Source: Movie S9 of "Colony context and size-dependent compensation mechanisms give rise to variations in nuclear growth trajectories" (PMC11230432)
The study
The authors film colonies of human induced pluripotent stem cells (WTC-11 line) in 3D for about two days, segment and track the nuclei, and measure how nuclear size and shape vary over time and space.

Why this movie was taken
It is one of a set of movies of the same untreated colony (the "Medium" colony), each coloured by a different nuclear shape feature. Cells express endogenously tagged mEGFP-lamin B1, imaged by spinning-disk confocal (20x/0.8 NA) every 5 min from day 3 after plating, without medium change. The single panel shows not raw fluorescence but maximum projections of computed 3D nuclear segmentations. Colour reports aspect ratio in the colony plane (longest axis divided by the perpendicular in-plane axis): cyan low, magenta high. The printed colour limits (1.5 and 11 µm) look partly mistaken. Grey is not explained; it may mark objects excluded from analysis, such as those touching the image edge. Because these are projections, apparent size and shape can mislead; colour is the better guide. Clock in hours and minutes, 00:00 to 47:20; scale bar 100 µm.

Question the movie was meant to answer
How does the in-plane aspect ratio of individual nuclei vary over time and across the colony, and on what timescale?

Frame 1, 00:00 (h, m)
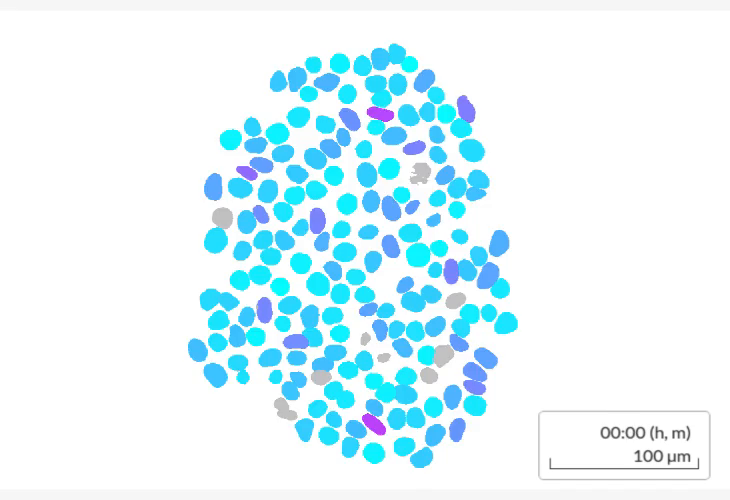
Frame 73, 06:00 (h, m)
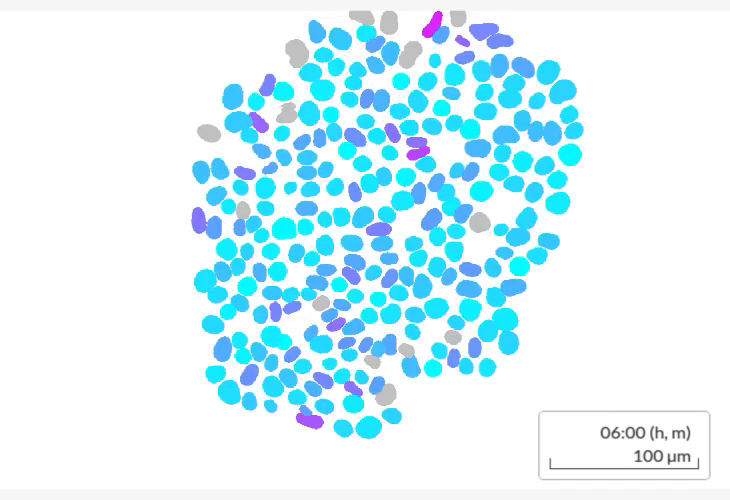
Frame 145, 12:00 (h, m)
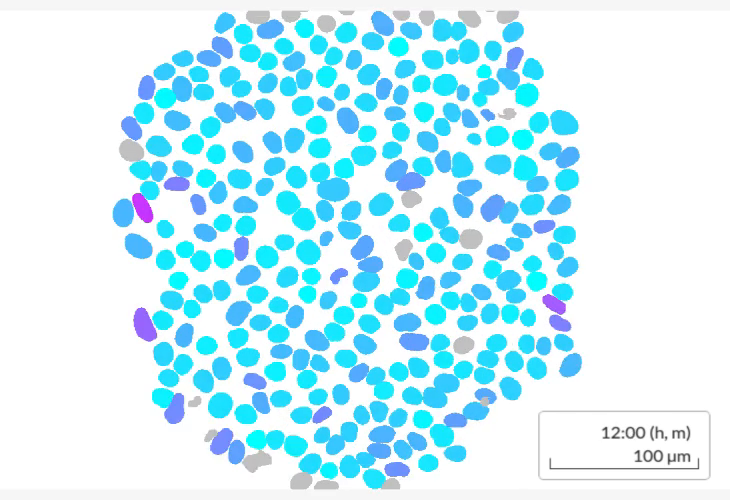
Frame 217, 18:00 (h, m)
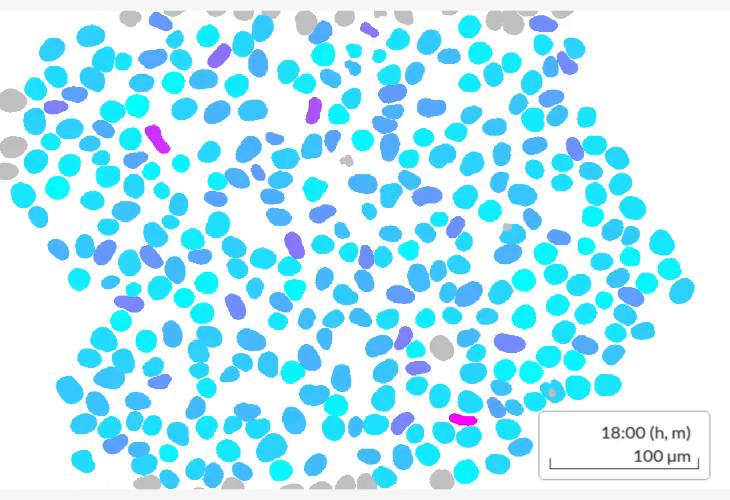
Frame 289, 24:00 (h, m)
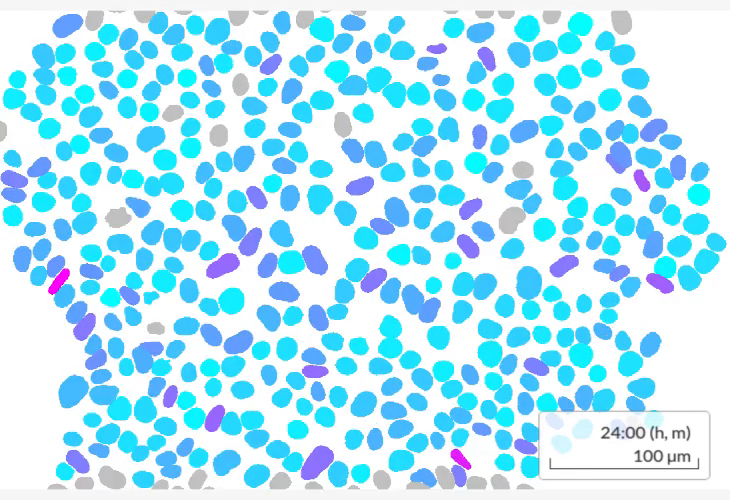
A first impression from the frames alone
Dividing cells briefly stretch neighbouring nuclei, with a delayed peak near daughter separation. Seen: nuclei beside a vanished outline become strong bars, then ease as small bodies and daughter nuclei fill the gap. My earlier count over about 250 probable divisions in the first 25 h had strongly stretched neighbours rising from about 1.5% to 6% some 30 min after outline loss, with recovery by 60-75 min and no change beside non-dividing nuclei. Known: confined mitotic cells push outward as they round. Inference: the late peak points to anaphase lengthening or daughter respreading as well as rounding, so a nucleus could act as a passive sensor of a division next door. Many neighbours do not stretch, and most stretching has other sources.

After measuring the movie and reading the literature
A dividing cell squeezes nuclei next door, directionally
When a stem cell in a sheet divides, nuclei beside it are on average slightly more stretched for about an hour; as the cell splits, those off its ends lie more side-on to it while those at its waist turn to point into the division site.

In a packed stem-cell sheet a cell about to divide must make room for itself, so nuclei next door should feel it. The first reader saw neighbours stretched into bars around division. I tracked every nucleus, decoded aspect ratio from colour and height from the matching height movie, and found divisions as an outline that vanished and two small nuclei that replaced it (413).

What is missing comes first. No membrane, spindle or myosin signal was imaged, divisions were found automatically, controls were not density-matched, and I counted averages, not how many single divisions show the pattern.

The observation holds as an average. Among 914 neighbours of 382 divisions, 3.7% exceed an aspect ratio of 1.75 before division and 8.2% twenty minutes after outline loss; neighbours of non-dividing nuclei stay near 3-4%. Recovery is noisy: 4.4% at sixty minutes but 6.9% at seventy-five. Aligned to daughter formation the mean peaks at +0.069 against +0.003 in controls, having begun to rise about 35 minutes earlier. The 'delayed peak' is a step on a plateau.

Direction is the informative part (389 divisions). Neighbours at the mother's waist become more tangential before anaphase (-0.107), then reverse (+0.036, later +0.078). Neighbours off her ends stay near baseline until the last ten minutes, then become strongly tangential (-0.127). I therefore do not claim a squeeze on all sides during rounding. Controls with random axes show no switch; the second ring shows a weak response. In the Small colony (364 divisions) the late reversal and mean rise repeat, but the excess of strongly stretched nuclei is modest, 9.6% to 14.4% against 11.3% to 12.6% in controls.

The inferred sequence is pressure from rounding, then anaphase elongation with furrowing, as the first reader suggested; early respreading is not excluded. Tilting is less likely: height gain and area loss are similar, where tilt should raise height far more, and tilt has no reason to follow the division axis. It was not measured nucleus by nucleus. Raw lamin in the one named case checked shows a nucleus bent into a bean around a mitotic cell.

The paper says nuclei are squished by neighbours over minutes and mentions mitotic events when discussing growth. In the text passages, Figs 1-3 and supplement search consulted, neighbour shape is not aligned to division; Figs 4-7 were not opened. From abstracts only, rounding cells push their surroundings (PMC4696517) and interphase cells insert between daughters (PMC6023609). This is a new nuclear case of known division mechanics. Captions of the Small and Medium raw and segmentation movies appear exchanged.

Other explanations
Tilting into vacated space (about 15% as main cause): also raises height. By simple geometry (inference), small tilt of a nucleus about twice as wide as tall should raise ln height several times more than it lowers ln area; relative to controls the two changes are similar (+4.8%, about -5%), and tilt does not predict the polar/equatorial split. Not excluded for individual nuclei: 3D tilt was not measured, and height is unavailable for Small.

Segmentation or merge artefact (about 3%): raw lamin shows bending in one case; the effect appears in the authors' 3D AR in one colony and in 2D outlines in another.

Density or age confound (about 5%): same-frame controls are flat, but not density-matched; control neighbours are larger and lower (area 343 vs 315 px, height 6.0 vs 6.5 um at -20 min), and first-ring neighbours of future mothers are already slightly tangential at -60 (-0.04 against about -0.012).

Passive reorientation into the space at the waist (about 20% as a contributor): explains radial pointing after division, not the earlier tangential change and height gain.

Daughter respreading (about 20% for the late step): the switch is present 5 min before daughters are segmented, which favours anaphase/cytokinesis, but 5 min sampling and lag in lamin reassembly do not exclude it.

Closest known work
Opened: PMC11230432 only (source, passages). Same: AR changes over minutes through squeezing by neighbours. Different: not aligned to division, no direction, no controls. Left as new against it: the division-aligned average and the polar/equatorial split.

Seen as abstracts only, not opened, so the comparison is provisional:
PMC4696517: rounding MDCK cells can deform micropillars to make space; here the neighbour's nucleus responds.
PMC7423972: review of force exerted by rounding cells.
PMC7539203: mitotic rounding deforms surrounding tissue.
PMC6023609: interphase cells insert between daughters during cytokinesis in intestinal organoids; closest to the equatorial change, but about cell position.
PMC4268690: divisions induce ordered flows in endothelial monolayers; motion, not nuclear shape.

None of the abstracts returned by 8 searches reported neighbour nuclear shape against division axis; full texts were not read.

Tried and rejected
Media-2 and media-5 as raw and track data for the main colony: they show another colony, so media-5 became the replicate. Tilt as main cause: not favoured by height against area. Purely local effect: second ring shows a weak AR rise and a weak polar sign change (+0.027 at -15 to -0.013 at +5), so not strictly confined to touching nuclei. All-round tangential squeeze during rounding: dropped, clear only at the waist. Splitting by long vs short mitosis: long-gap output was cut off, so the late step was not separated from time since outline loss. The share of all stretched nuclei due to divisions, the volume-dip test and raw views of a second named case were requested past the call limit and did not run. The first reader's 1.5% baseline was not reproduced (3-4% here over the whole movie); the rise was. First segmentation attempt returned nothing.

